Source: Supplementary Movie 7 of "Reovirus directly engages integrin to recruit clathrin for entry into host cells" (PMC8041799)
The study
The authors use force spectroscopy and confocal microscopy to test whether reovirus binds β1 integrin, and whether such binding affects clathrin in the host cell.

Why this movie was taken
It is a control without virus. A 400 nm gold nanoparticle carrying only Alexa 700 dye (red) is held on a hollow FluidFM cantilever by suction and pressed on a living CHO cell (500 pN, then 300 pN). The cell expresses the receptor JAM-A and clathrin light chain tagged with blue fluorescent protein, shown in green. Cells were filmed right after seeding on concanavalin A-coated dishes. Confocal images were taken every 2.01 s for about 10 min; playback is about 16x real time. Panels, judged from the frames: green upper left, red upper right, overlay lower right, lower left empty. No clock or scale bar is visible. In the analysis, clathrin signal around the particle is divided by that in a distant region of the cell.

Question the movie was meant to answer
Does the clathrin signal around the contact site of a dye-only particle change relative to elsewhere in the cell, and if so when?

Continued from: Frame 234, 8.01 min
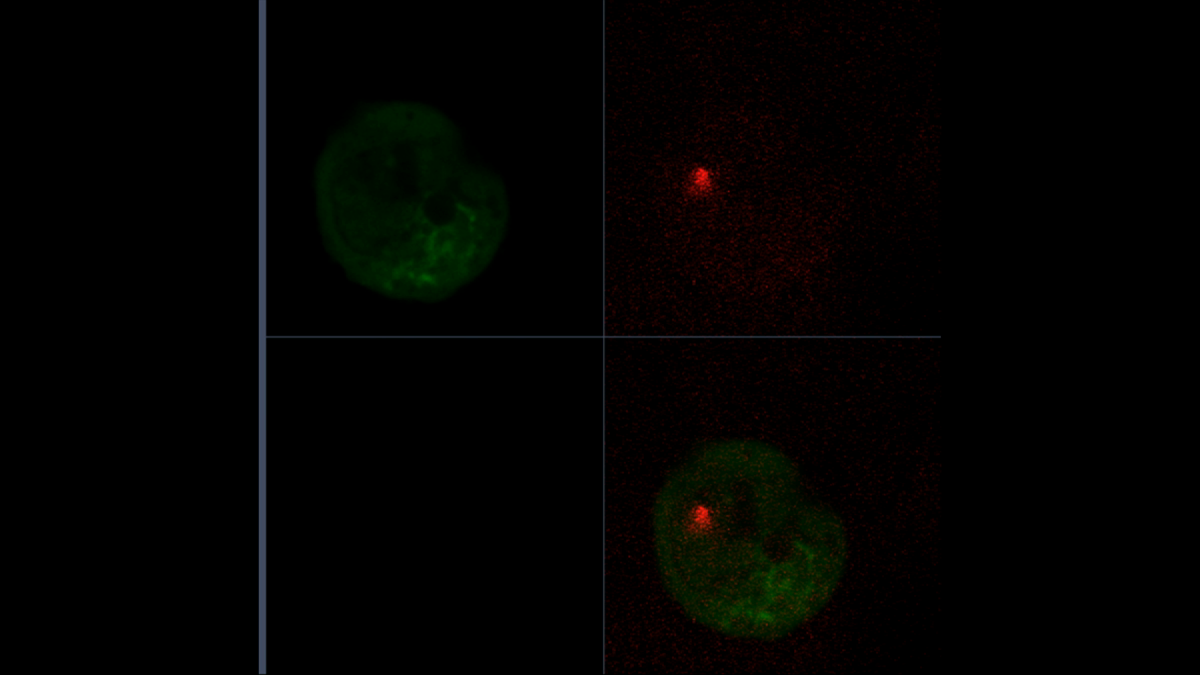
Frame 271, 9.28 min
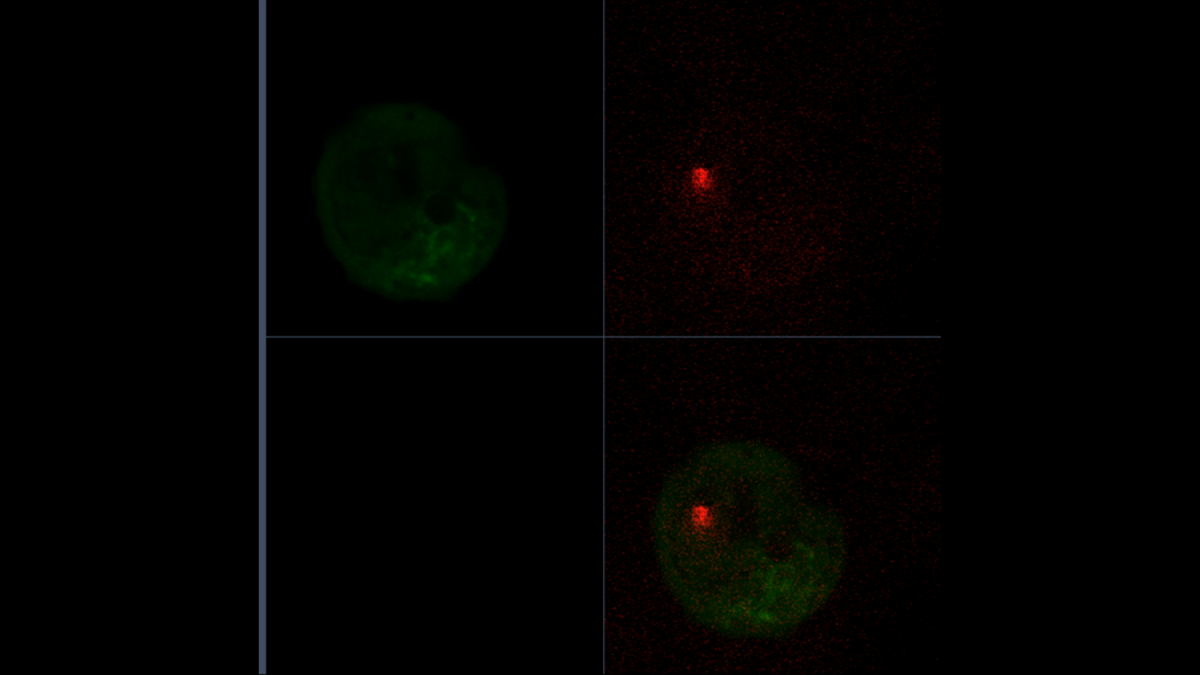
The cell has settled into a quiet, rounded state: no new distinct bleb rises from its margin between 8.0 and 9.3 min, and its outline and vacuoles largely keep their places, with only a low, slow bulge at the edge beside the clathrin network. Cortical tension and membrane attachment may have come closer to balance as the cell recovers from seeding, but the weakened clathrin signal could hide thin protrusions.

After more than nine minutes of contact, clathrin still forms no ring or patch around the Alexa 700 particle, and the strands on the far side fade in place. Against regions of similar starting signal well away from the bead, the contact signal changes by only a few per cent in this interval, so pressing without viral ligand is producing no late recruitment. A few pits, or clathrin outside this plane, would escape notice. The particle's steady position says little about uptake, because suction holds it on the cantilever.

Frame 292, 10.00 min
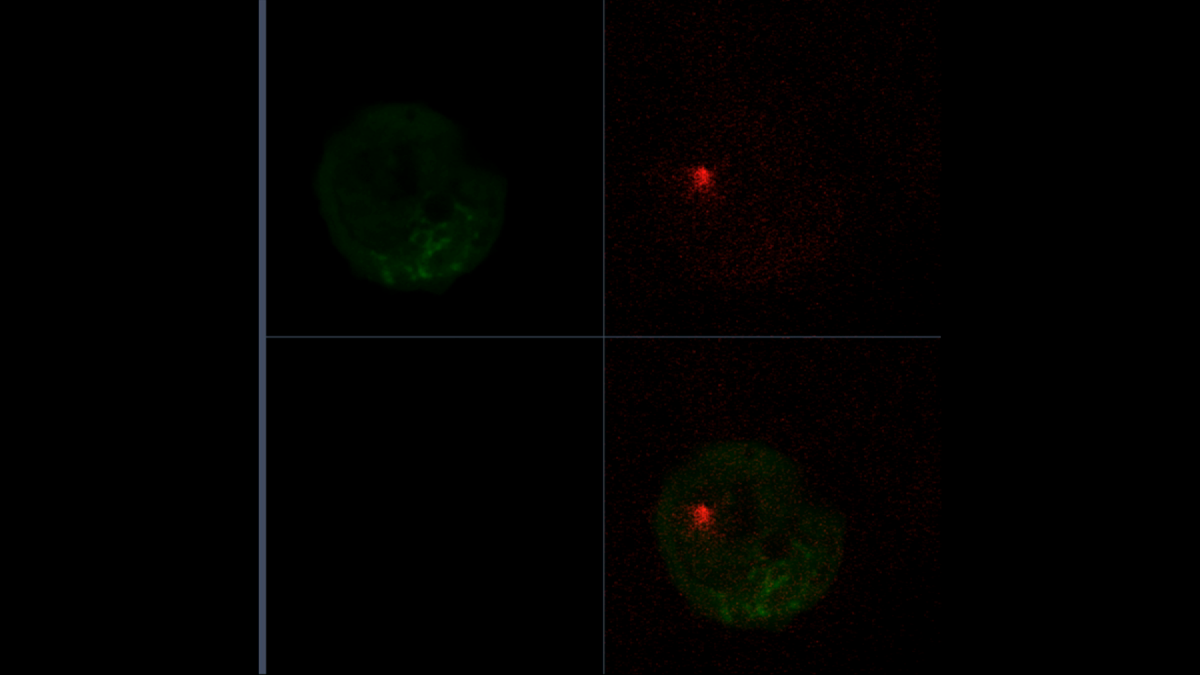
The cell stays quiet and rounded, with no new bleb and the clathrin strands in their earlier layout, up to the next-to-last image at 9.97 min. Only the final 2 s image differs, and only in the part of the cell away from the bead: there the strands look sharper and differently arranged, the cytosol is dimmer and the margin lies slightly inward, while the contact and the half of the cell beyond it are unchanged. A network that held its layout for nearly ten minutes would not reassemble across half a cell in one image. Probably the focal plane or the cell moved partway through this last scan, after the contact had been recorded. Whatever moved, the altered strands should not be read as clathrin recruitment, and the contact-to-distant ratio in this image shifts if the distant region lies in the changed part.

Clathrin still forms no ring or patch at the contact. Over ten minutes, this one cell remodels its surface and its reporter fades to roughly an eighth of its starting signal, but pressing with a virus-free particle causes no visible local clathrin gathering.

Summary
Clathrin normally cycles between cytosol and membrane coats, and a pit usually takes tens of seconds to a couple of minutes to form. Here a rounded CHO cell meets a pressed, virus-free particle. At 0 min, tagged clathrin fills the cytoplasm and is densest, saturated on display, in a mass around vacuoles. As the reporter fades cell-wide to roughly an eighth of its start, most likely by bleaching, the mass resolves by 0.93 min into a network that largely keeps its layout to 9.97 min. During the first minute the spot under the particle darkens more than the rest of the cell while the particle brightens, as if the bead dents the surface. From about 1.1 min the cell raises and retracts bleb-like protrusions at changing sites, inflating within about 5–15 s and sinking back over one to two minutes. Pressure and actomyosin probably drive them, but neither was measured. The last distinct one flattens by 8.0 min, and the cell stays quiet and rounded. Clathrin gathers visibly at the contact at no time. The altered strands in the final image probably reflect a plane shift or movement partway through that scan. The cell never visibly spreads.

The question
The contact gains no clathrin ring or patch relative to elsewhere in the cell at any time. Its signal starts about a sixth below the clathrin immediately around it. Against unsaturated regions elsewhere it falls by about 14–23% within the first half minute, and it is about a third dimmer than its surroundings from roughly 1 to 6 min. It then stays flat or recovers partly, depending on the reference region; against most it stays below its starting level. The early fall probably reflects the bead settling and displacing cytoplasm, with focus and display offset as possible contributors, rather than active loss of clathrin. In the study's movie with a virus-coated particle, the signal at the bead relative to its surroundings rises about 2.5-fold, so a gain of that size would have been seen here. Pressing alone therefore caused no strong recruitment in this cell. A few pits could still hide in cytosolic signal, the plane may miss the contact membrane, and the late ratio is unreliable because the signal is so weak. A reference in the initially saturated mass, or in the part altered in the final image, would distort it.

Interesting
1. The cell blebs at scattered sites from about 1.1 to 8 min, then quietens. This could reflect cortical tension settling after seeding. The protrusions are clear, the cause is uncertain, and fading may hide late ones. Test: film membrane and actin markers with and without the bead, violet light or blebbistatin.

2. The clathrin network holds its layout for nearly ten minutes. Individual triskelia could still exchange within stable Golgi or endosomal membranes, or overexpressed protein could be aggregated. Persistence is fairly certain, identity is not. Test: photobleach part of the network to measure recovery, and co-label Golgi, endosomes and endogenous clathrin.

3. The contact becomes clathrin-poor within the first minute. Indentation by the bead would explain it, but a focus change could too. The relative fall is fairly certain, its cause a guess. Test: take image stacks with a cytosolic marker and a membrane dye at several forces, and see whether all cytoplasm is displaced or only clathrin.

